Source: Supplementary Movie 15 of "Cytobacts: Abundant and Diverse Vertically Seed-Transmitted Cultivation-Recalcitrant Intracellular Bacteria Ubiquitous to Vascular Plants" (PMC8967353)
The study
The authors use live bright-field microscopy, plating on bacteriological media and DNA sequencing to look for bacteria inside the tissues of field-grown plants, and test whether seed embryos carry them.

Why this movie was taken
It belongs to the seed-embryo part. Embryos of watermelon (Citrullus lanatus, cv. Arka Manik) were cut out of seeds from fresh fruit without the seed coat, surface-sterilized and ground in filtered sterile water (one embryo per ml). The text says that 1:10 or 1:100 dilutions were used for microscopy because the original was too dense; which one is shown is not stated. This is a homogenate, not intact tissue. General method: bright field, 100x oil objective (1000x), either unstained or with dilute safranin or crystal violet; staining here is not stated. No fluorescent marker or scale bar. The printed clock runs from 00:00:00 to 00:00:20, apparently hours:minutes:seconds. Particle types are not labelled.

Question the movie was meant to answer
What particles are present in the embryo homogenate, and do any of them move, and how?

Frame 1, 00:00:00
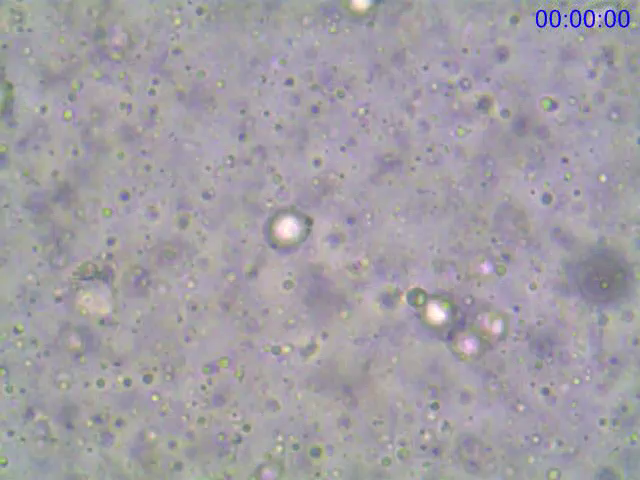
A watermelon embryo is mostly cotyledon, and in cucurbit seeds generally those cells are packed with oil bodies (lipid droplets coated in phospholipid and oleosin) and protein storage vacuoles, reserves that feed the seedling at germination. Grinding has broken the cells open, so these stores now float in water with plastids, mitochondria, membrane fragments and any bacteria the embryo carried. No intact tissue is recognisable here.

The suspension is crowded and mixed. A few large, smooth spheres, one alone and several stuck together, focus light into bright centres, as bodies denser optically than water do; they are probably oil drops, perhaps merged during grinding, or protein bodies. Around them lie hundreds of much smaller, mostly round particles, dark or bright partly according to their depth. Some could be coccoid or short rod bacteria, but small oil bodies and organelle fragments look alike in bright field, and with no scale bar or specific label, shape cannot decide.

Motion is therefore the test. Brownian jostling should shake every small particle, living or not, and more strongly the smaller it is; flow would carry neighbours together; a swimming bacterium would make directed runs independent of its neighbours. This single frame shows none of these yet.

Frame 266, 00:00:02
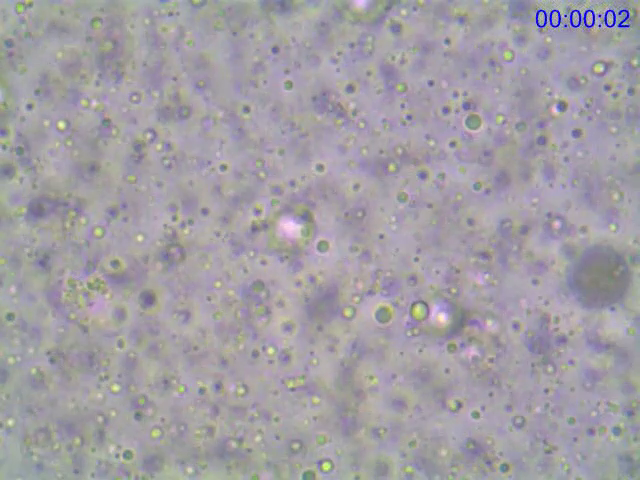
The loosened seed reserves are jostling in the water, most plausibly by Brownian motion, while a slow current carries them the same way. Small particles wander irregularly about this shared drift, and the spread of their wandering grows in proportion to time, as random thermal kicks predict. The drift is only about a tenth of a large-sphere diameter per second. The big spheres barely travel, so they are probably resting on the glass. The granules beside one large body, and the smaller sphere beside another, both slide with the drift by a third of a large-sphere diameter or slightly more, so they probably lie in the moving liquid at another depth and are neither fused nor firmly stuck.

The best-followed mover is a short, irregular body below the spheres: it swings from upright to nearly level while drifting by just under one large-sphere diameter. This could be a small clump of oil bodies or bacteria turned by Brownian motion and carried by the weak flow. No particle makes a recognisable swimming run, although a brief run could be missed in this crowd.

The focal plane also shifts, so spheres dimming or gaining bright centres need not mean they changed or that particles were released.

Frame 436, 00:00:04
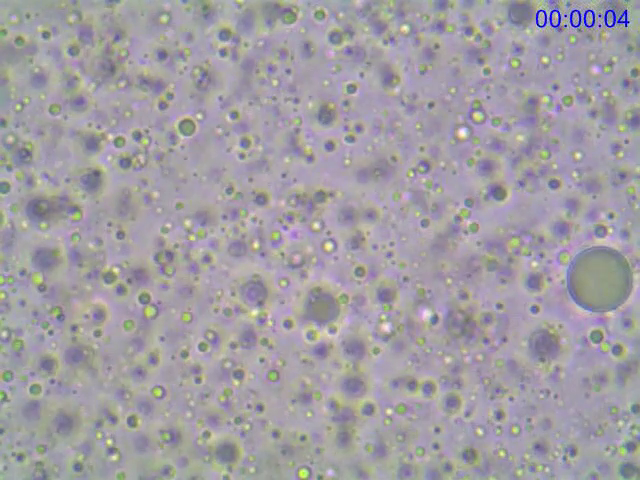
The seed reserves are still jostling passively, while the focus travels to another depth of the suspension, so most of what appears or fades here is material at different levels, not release or breakdown. The largest sphere stays in place and sharpens into an even, smooth-rimmed body with no visible internal structure. That suits an oil drop, though a uniform protein body remains possible. A second dark body also comes into view, with small round particles around its edge that may be attached or simply overlapping. The bright-centred spheres shrink to points or fade, as lens-like bodies do when focus changes, and the granular clump blurs out without visibly dispersing.

Small particles wander irregularly about the same slow, shared drift as before, so Brownian motion and a weak current act together: a small sphere near the central bright body wanders out and partly back, and another drifts less than a large-sphere diameter. The turning body is lost from focus, so its identity stays open. No particle makes a traceable swimming run, but movement through depth would be easily missed.

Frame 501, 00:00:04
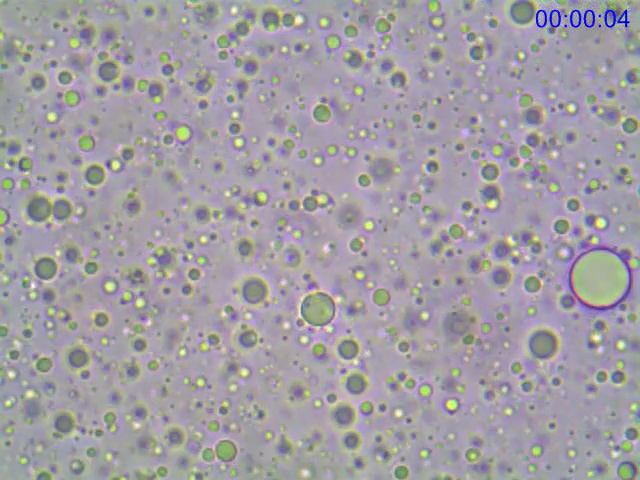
The freed seed reserves now look more like an oil-in-water emulsion, because many of the dark, vague bodies resolve into smooth spheres of graded sizes as the focus reaches their level. Oil bodies that partly merged during grinding would give this range. Protein bodies in cucurbit seeds often contain crystalloid or globoid inclusions, and none is evident in the larger spheres, which favours oil without proving it.

The dark body near the centre becomes a clean sphere with one small particle still at its rim; most of the others around it are lost from view, so they were probably overlapping material rather than a bacterial coat. Likewise, an elongated dark shape becomes two neighbouring spheres, a warning against calling blurred rods bacteria.

In under a second the big spheres hold position while small particles shift slightly and irregularly, as Brownian motion predicts. No particle makes a traceable swimming run, although non-motile bacteria could still be present among the smallest ones.

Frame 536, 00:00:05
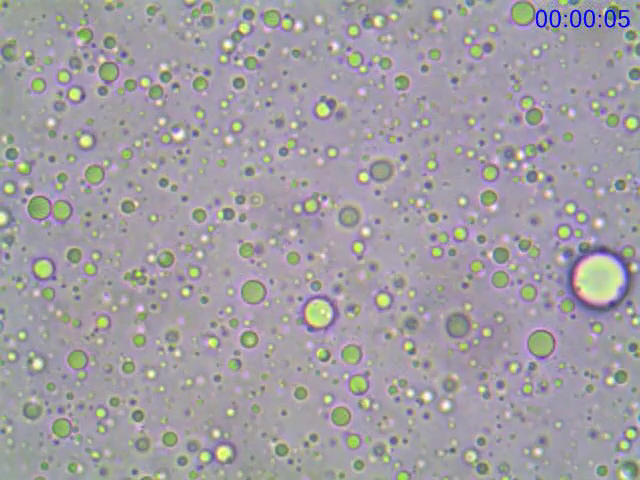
The freed reserves continue to behave as a stable, passive emulsion. As the focus travels on, spheres of many sizes follow the same course, from dark to evenly bright and then bright-centred. This suggests that much of the smaller material shares the big spheres' high refractive index. Oil bodies fit best, but protein bodies could act similarly, and bacteria also refract more than water, though usually more weakly. Three faint bodies that looked grainy sharpen into plain spheres, so their texture gives no evidence of bacterial clusters.

Two neighbouring spheres at one side stay side by side without merging. In intact seeds, oleosins keep oil bodies apart by steric hindrance and surface charge [PMC6914826]; remnants of that coat probably still do so here, although a third of a second is a very short test.

Neighbouring mid-sized spheres shift slightly in different directions while the largest stays put, as Brownian motion predicts. The slow common drift persists, but it is too weak to show beside the jostling over so short a time. No swimming run can be traced, but non-motile bacteria remain possible.

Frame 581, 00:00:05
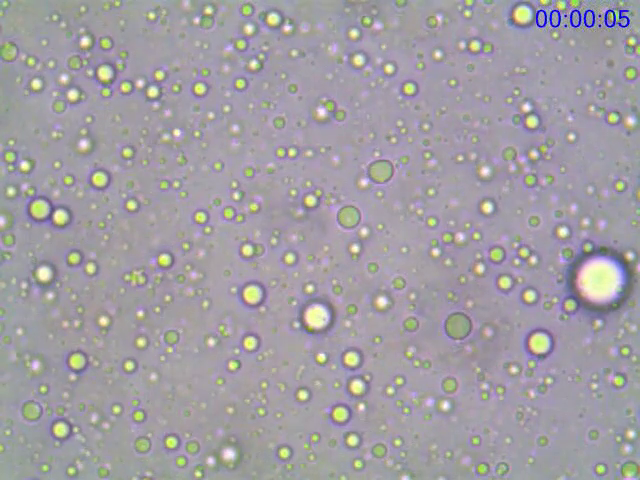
The freed reserves remain a passive emulsion, with no visible merging in this fraction of a second. Of the two touching spheres, the smaller slips slightly around its partner while both keep separate rims. They are therefore in loose contact at most, as expected if a surface coat, probably remnants of oleosin and phospholipid, still resists fusion.

Most spheres turn bright-centred together as the focus moves, but three larger pale ones and some smaller ones only now become sharp and even. They probably lie at another depth, though a lower refractive index, as in a more watery or protein-rich body, is possible.

Mid-sized spheres step in different directions, one by about half its neighbour spacing or less, while the largest stays put, again fitting Brownian motion. One tiny clump stays grainy through the focus change and holds its place: it could be clustered oil bodies, debris or bacteria. No traceable particle swims.

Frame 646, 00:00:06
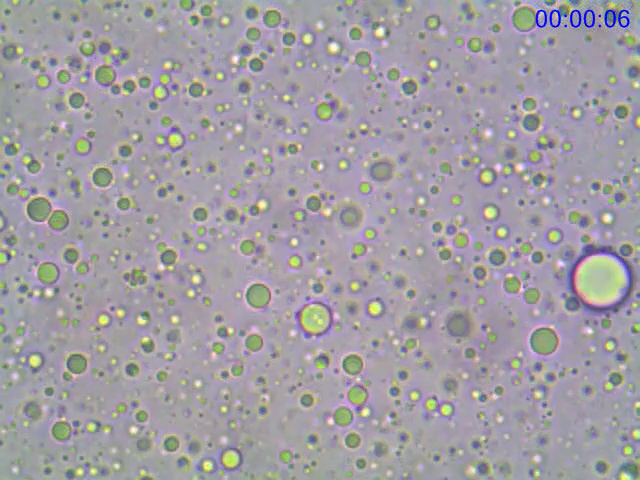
The freed reserves remain a stable emulsion with no visible merging, while the focus reverses and bright-centred spheres become evenly bright or dark. The three paler large spheres follow the same course ahead of the rest, darkening and blurring. This favours a different depth over the lower refractive index I suggested earlier. They barely move, so they probably rest on the glass.

Several small round bodies keep to the rim of the largest sphere, and fine particles dot the central one. Some probably adhere, as small oil bodies, debris or bacteria could, so my earlier reading of mere overlap may have been too strong. The smaller sphere of the touching pair slips further around its partner, yet both keep separate outlines.

Mid-sized spheres shift by less than their own diameter. Several move the same way and others across them, so Brownian motion may be joined by weak drift. The grainy clump, a cluster of rounded granules, stays fixed. No swimming run is traceable.

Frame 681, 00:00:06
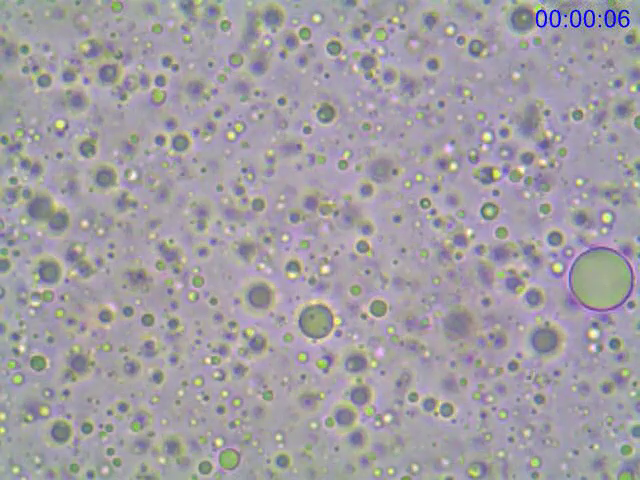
The freed reserves remain a passive emulsion, with no visible merging or breakdown, and the focus continues in the same direction. Mid-sized spheres darken first, then the central one evens out, and the largest follows last, becoming a uniform disc with a thin rim. Bigger spheres are weaker lenses, so this order need not mean different contents. Many tiny round bodies sharpen only now, showing that the fine material is spread through depth.

The specks on the central sphere stay with it, turning from bright to dark. They are probably stuck to its surface, but inclusions inside a protein body are also possible. The bodies around the largest sphere fade instead, so they lie off its equator and my case for their adhesion is weaker.

Several mid-sized spheres shift by less than a diameter, often the same way, while large spheres and the grainy clump hold still. This fits weak drift plus Brownian motion. No swimming run is traceable.

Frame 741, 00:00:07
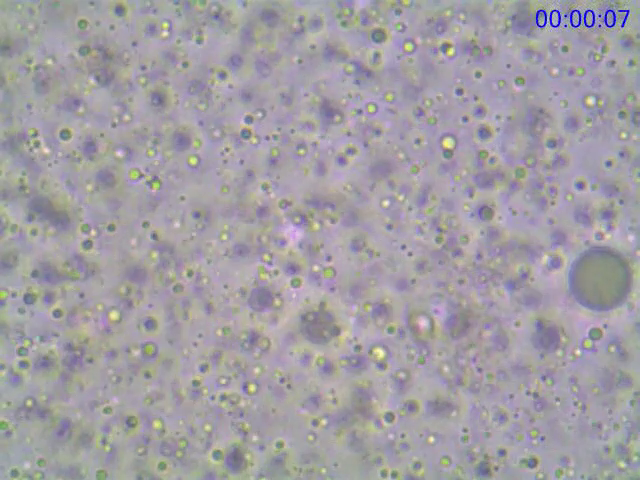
The freed reserves remain a stable emulsion with no visible merging. The focus moves further from the large spheres' midplanes, mostly early in this interval, and then slows. As the central sphere's outline blurs, several round granules sharpen across its face and edge. They must therefore lie at a level other than its equator, which fits small oil bodies, debris or bacteria stuck to its surface, or trapped between it and the glass, better than inclusions spread through a protein body. Chance overlap remains possible.

The touching spheres blur into one elongated shadow, reversing the earlier sharpening and again showing how poorly shape identifies bacteria here. Elsewhere, two small bodies below the largest sphere stay close together while shifting slightly, so they may be weakly attached. Some fine particles also lie in pairs resembling cocci, but small oil bodies would look the same.

The small particles shift irregularly over short distances, consistent with Brownian motion, and no swimming run is traceable.

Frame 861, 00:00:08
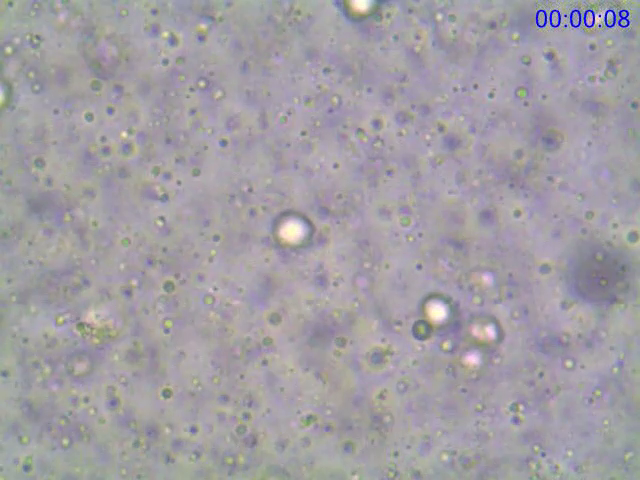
The freed reserves prove to be spread in depth: a crowded layer holding the largest sphere gives way to a sparser one with a lone bright-centred sphere and a small cluster. Their large members match the group seen at the start and do not appear to have merged or dispersed, so they probably rest on or near one glass surface. Other material has shifted past them since then: the smaller sphere beside a large one now lies about a quarter-turn further round it, and the granules first seen at one edge of a pale body now lie at its opposite edge. Both went the way of the slow drift, so they are probably suspended at another level rather than attached.

Small bodies pass from bright to dark as the focus travels. For dense spheres, this means the focal plane is moving away from the objective. If the microscope is upright, the largest sphere and most fine material lie nearer the coverslip, as buoyant oil would, while the cluster lies deeper. Denser protein bodies could sink there, so my oil reading is less secure for these, though trapped oil drops are possible.

Bright specks sharpen over the largest sphere's fading face; they may adhere to it or float at this level. Fine particles shift irregularly about the shared drift, and no swimming run is traceable.

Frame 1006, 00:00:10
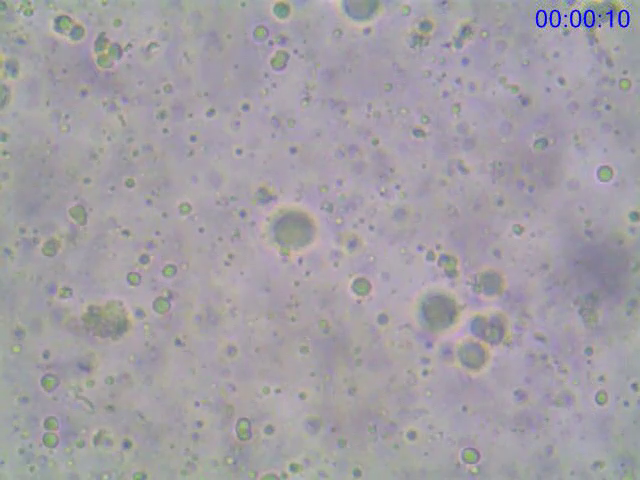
The freed reserves appear to include a settled population on the far glass. As the focus moves deeper, the large spheres' midplanes come first, then those of the smaller cluster members and last those of the smallest singles and pairs. Spheres resting on one surface would give this order, since smaller ones have their centres closer to it. Nearer the objective, smaller spheres darkened first, as if pressed against the opposite glass, so geometry may explain that order better than lens strength. If the microscope is upright, this suggests buoyant oil above and denser protein bodies below, though sticking to glass could also hold either.

The small sphere beside the large one blurs away before its neighbour reaches midplane. It therefore sits nearer the objective, which supports its being carried past rather than touching.

One cluster body resolves into two spheres pressed together, and other settled bodies form pairs or triplets without visible merging. They stay almost fixed while fine particles jostle, and the granules still overlap the settled body beside them; no swimming run is traceable.

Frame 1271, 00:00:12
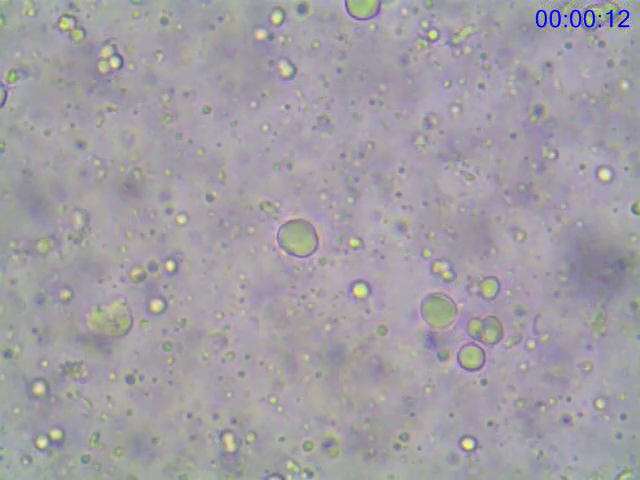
The settled reserves now look loosely sedimented rather than glued to the glass. Focus runs past them until even fine particles lose their sharp edges, as expected beyond the suspension's edge, then returns: small spheres sharpen first and go bright-centred while large ones are still becoming even, supporting their resting on one surface.

One pair of small spheres swings from upright to oblique without separating, and other small bodies shift in different directions. The central sphere drifts gradually by about a fifth of its diameter, so "almost fixed" was too strong. Such loosely held material fits dense protein bodies sinking, if this is the lower glass. The central sphere's slightly angular outline also suits a protein body better than a free oil drop.

The granular clump now reads as two things. A settled body with a partial smooth rim and granular contents stays put; it may be a protein vacuole with inclusions or a particle-coated sphere. Beside it, on the downstream side of the drift, a dark blurred patch has emerged, probably the loose granules, which came into focus before the body did and so float nearer the objective. No swimming run is traceable, though blur hides small movers for part of this interval.

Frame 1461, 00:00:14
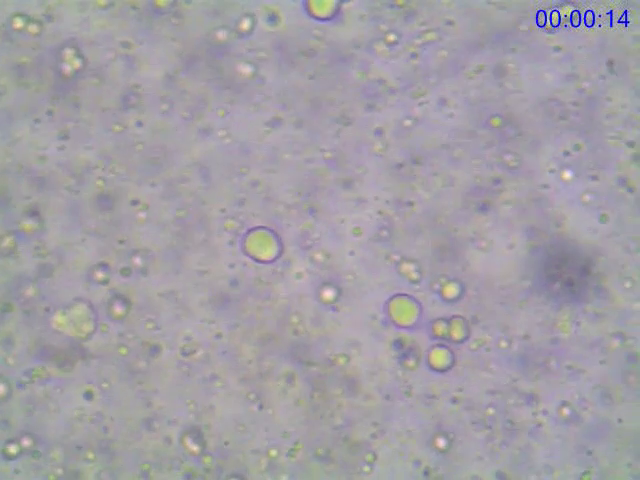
The freed reserves stay loosely settled and show no visible merging or swelling. Nearly everything shifts the same way late in the interval, by a little under one central-sphere diameter. Settled spheres, the rimmed granular body and the blurred large body at another depth keep almost the same arrangement, and fine particles streak along that direction. A moved slide explains this better than active motion or flow, which should vary with depth.

Before that, fine particles jostle about a slow shared drift while the larger spheres barely move, and the blurred granular patch edges further from the settled body in the same direction. This suggests a weak current in the water above bodies resting on the glass. The focus backs toward the objective, so small spheres become bright-centred ahead of large ones, again fitting bodies on one surface. The overlapping pair beside the cluster now reads as two neighbouring bodies with separate outlines, so it remains unfused.

A thin, curved dark body next to that pair holds its place until the late blur. It could be a rod-shaped bacterium or a membrane fragment, but it does not swim, and no other particle makes a traceable run.

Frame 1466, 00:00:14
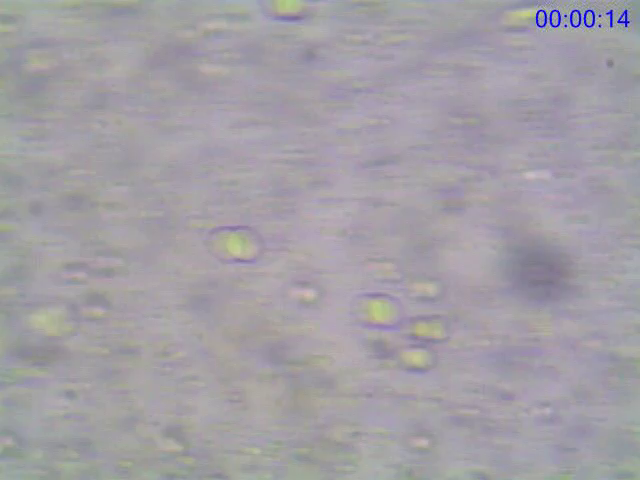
The whole preparation is being carried sideways as one, so the freed reserves are moving with the slide rather than under their own power. The central sphere, the cluster, the granular clump and the blurred large body at another depth all travel the same way by roughly two-thirds of the central sphere's diameter, keeping almost the same spacing. One small dark speck stays sharp and in place while everything around it streaks. It is therefore probably dirt in the optics, not a stationary bacterium, and it strengthens the case for a moved slide over bulk drift in the liquid.

The settled spheres are not dragged out of their arrangement, and no merging or breakup is visible. Their oblong outlines and the central sphere's doubled bright centre are motion smear, not deformation or division. Likewise, fine particles drawn into short lines should not be read as rod-shaped bacteria. Brownian jostling and any swimming cannot be judged during this movement.

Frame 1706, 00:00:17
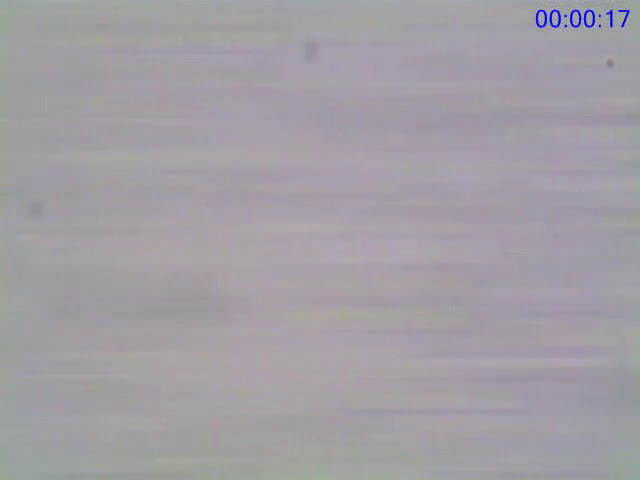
The embryo homogenate has a similar make-up beyond the first area: as the slide moves sideways with two brief pauses, settled spheres lie among the same crowd of fine particles. The original cluster survives the first move with its arrangement intact. Fine particles and the blurred large body at another depth travel the same distance, so the thin water film moves with the glass, and this is not a test of how firmly the cluster is held.

Several large bodies in the new areas are egg-shaped or bluntly angular even when still. Surface tension should round a free oil drop, so this strengthens the case for protein bodies. Another compact granular clump, without a clear smooth rim, is probably cell debris or aggregated reserves, though it could include bacteria.

During the pauses, large bodies creep on together by about a tenth of their diameter as the slide settles, while fine particles shift irregularly about that movement, as Brownian motion predicts. A few thin, rod-like bodies could be bacteria or membrane fragments; none makes a traceable swimming run, but each pause is short. The renewed streaking is slide movement and hides any motility.

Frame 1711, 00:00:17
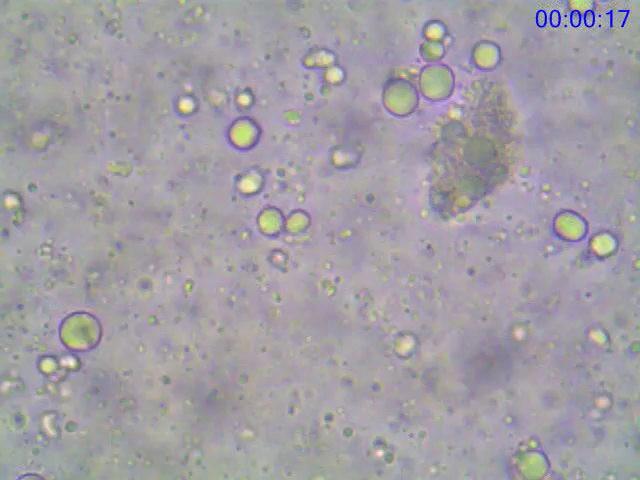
The homogenate still holds at least one large piece that looks like the inside of a ruptured embryo cell. As the slide comes to rest on a new area, a granular mass about four large-sphere diameters long appears, with several smooth spheres in or against it. In oilseed cotyledon cells generally, protein bodies sit in cytoplasm packed with tiny oil bodies. This mass probably preserves that arrangement, which further favours protein bodies for the spheres. Its edge is frayed and shows no continuous wall. Debris gathered after grinding is also possible, and its grain could hide bacteria.

A free sphere nearby is distinctly oval with the slide nearly still, again unlike an oil drop. Another contains a darker patch, perhaps a crystalloid inclusion or an overlapping particle, so my earlier point that large spheres lack inclusions is less secure. Touching spheres stop together, unfused.

Slide movement masks Brownian motion and swimming until the end, so this interval cannot test motility.

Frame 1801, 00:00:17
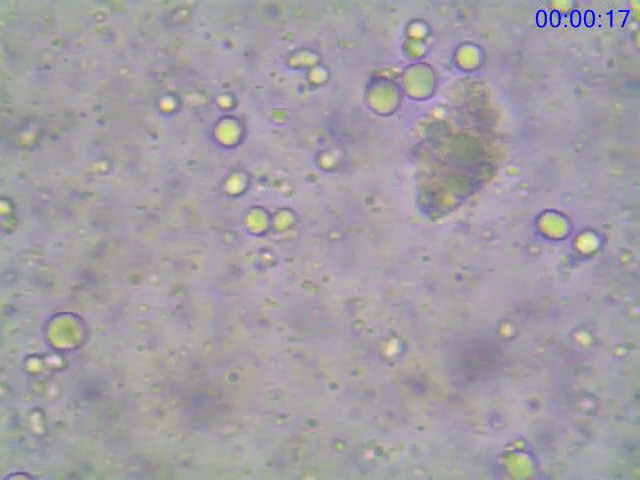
The piece of ruptured cell holds together as one body. While the slide creeps slightly one way and then moves off sideways, its smooth spheres keep their places in the granular material and its frayed end sheds nothing visible. The material is therefore cohesive, probably cytoplasm and oil bodies bound by membrane and protein remnants. One flank is fairly straight and sharply edged, so a scrap of wall or plasma membrane may persist there. The embedded spheres look duller and less sharply rimmed than the free ones. Oil-rich cytoplasm may match their refractive index better than water does, although depth or scattering could also explain this.

The free oval sphere keeps its shape and orientation while almost still, so its form is not motion smear. The dark patch in another large sphere travels with it, favouring an inclusion or attached particle over chance overlap, until the late slide movement blurs it.

Touching spheres do not merge. Fine particles shift only slightly against the spheres before the late slide movement streaks them, and no swimming run is traceable.

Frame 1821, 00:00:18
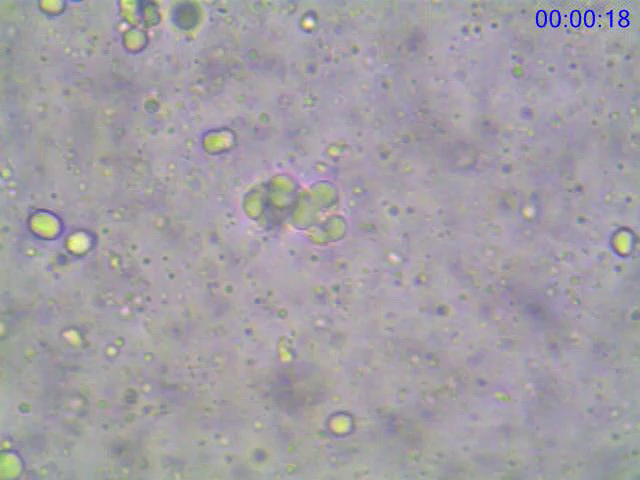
The embryo homogenate also holds compact groups of reserve bodies with little cytoplasm left around them. As the slide carries the ruptured cell piece away, a cluster of at least six smooth bodies comes to rest in view, several pressed together, with a little dark granular material between some of them. They are probably protein bodies, perhaps from one broken cell and held by cytoplasmic or membrane remnants, though later clumping is possible. Borders remain visible between most of them, so they are packed rather than fully merged.

The oval sphere and its smaller neighbour cross most of the field with their spacing and orientation unchanged, and even some small bodies below them keep their places. This fits a moved slide carrying its thin water film with it. Because suspended material travels with the film too, the shared shift does not show which bodies are attached to the glass.

A short barrel-shaped body nearby could be two touching spheres or one protein body with an inclusion. Streaking hides Brownian motion and swimming throughout the move, so this interval says nothing about motility.

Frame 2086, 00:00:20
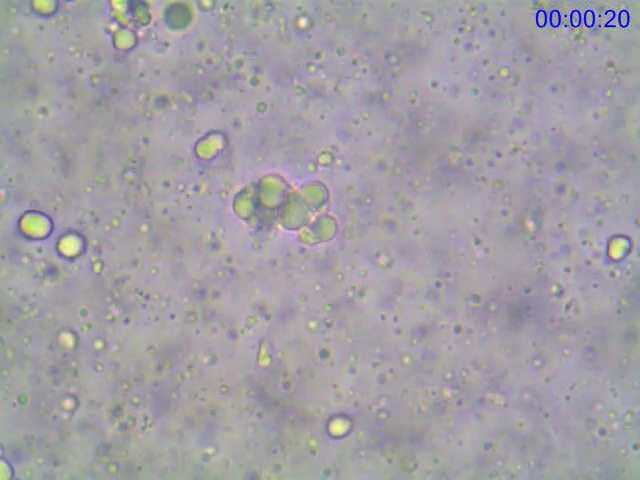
The embryo's loosened reserves jostle and turn passively now that the slide is almost still. The barrel-shaped body tilts from nearly level to oblique without travelling far. A slight waist now favours two touching bodies, though one protein body with an inclusion remains possible. A small two-lobed particle beside the oval body's neighbour swings toward upright, and a tapered fragment below the cluster drifts by less than a large-sphere diameter relative to it. Brownian motion, perhaps with weak drift, explains these movements.

The cluster keeps its arrangement while its members' borders become clearer with a small focus change, strengthening the reading of packed protein bodies held by remnants of their cell. No member swells, merges or detaches.

Fine particles rearrange irregularly, and none makes a traceable swimming run during this better test of motility. That does not exclude brief swimmers or non-motile bacteria: some tiny round and paired bodies could be cocci, but oil bodies look the same, so identification needs specific staining, culture or sequencing.

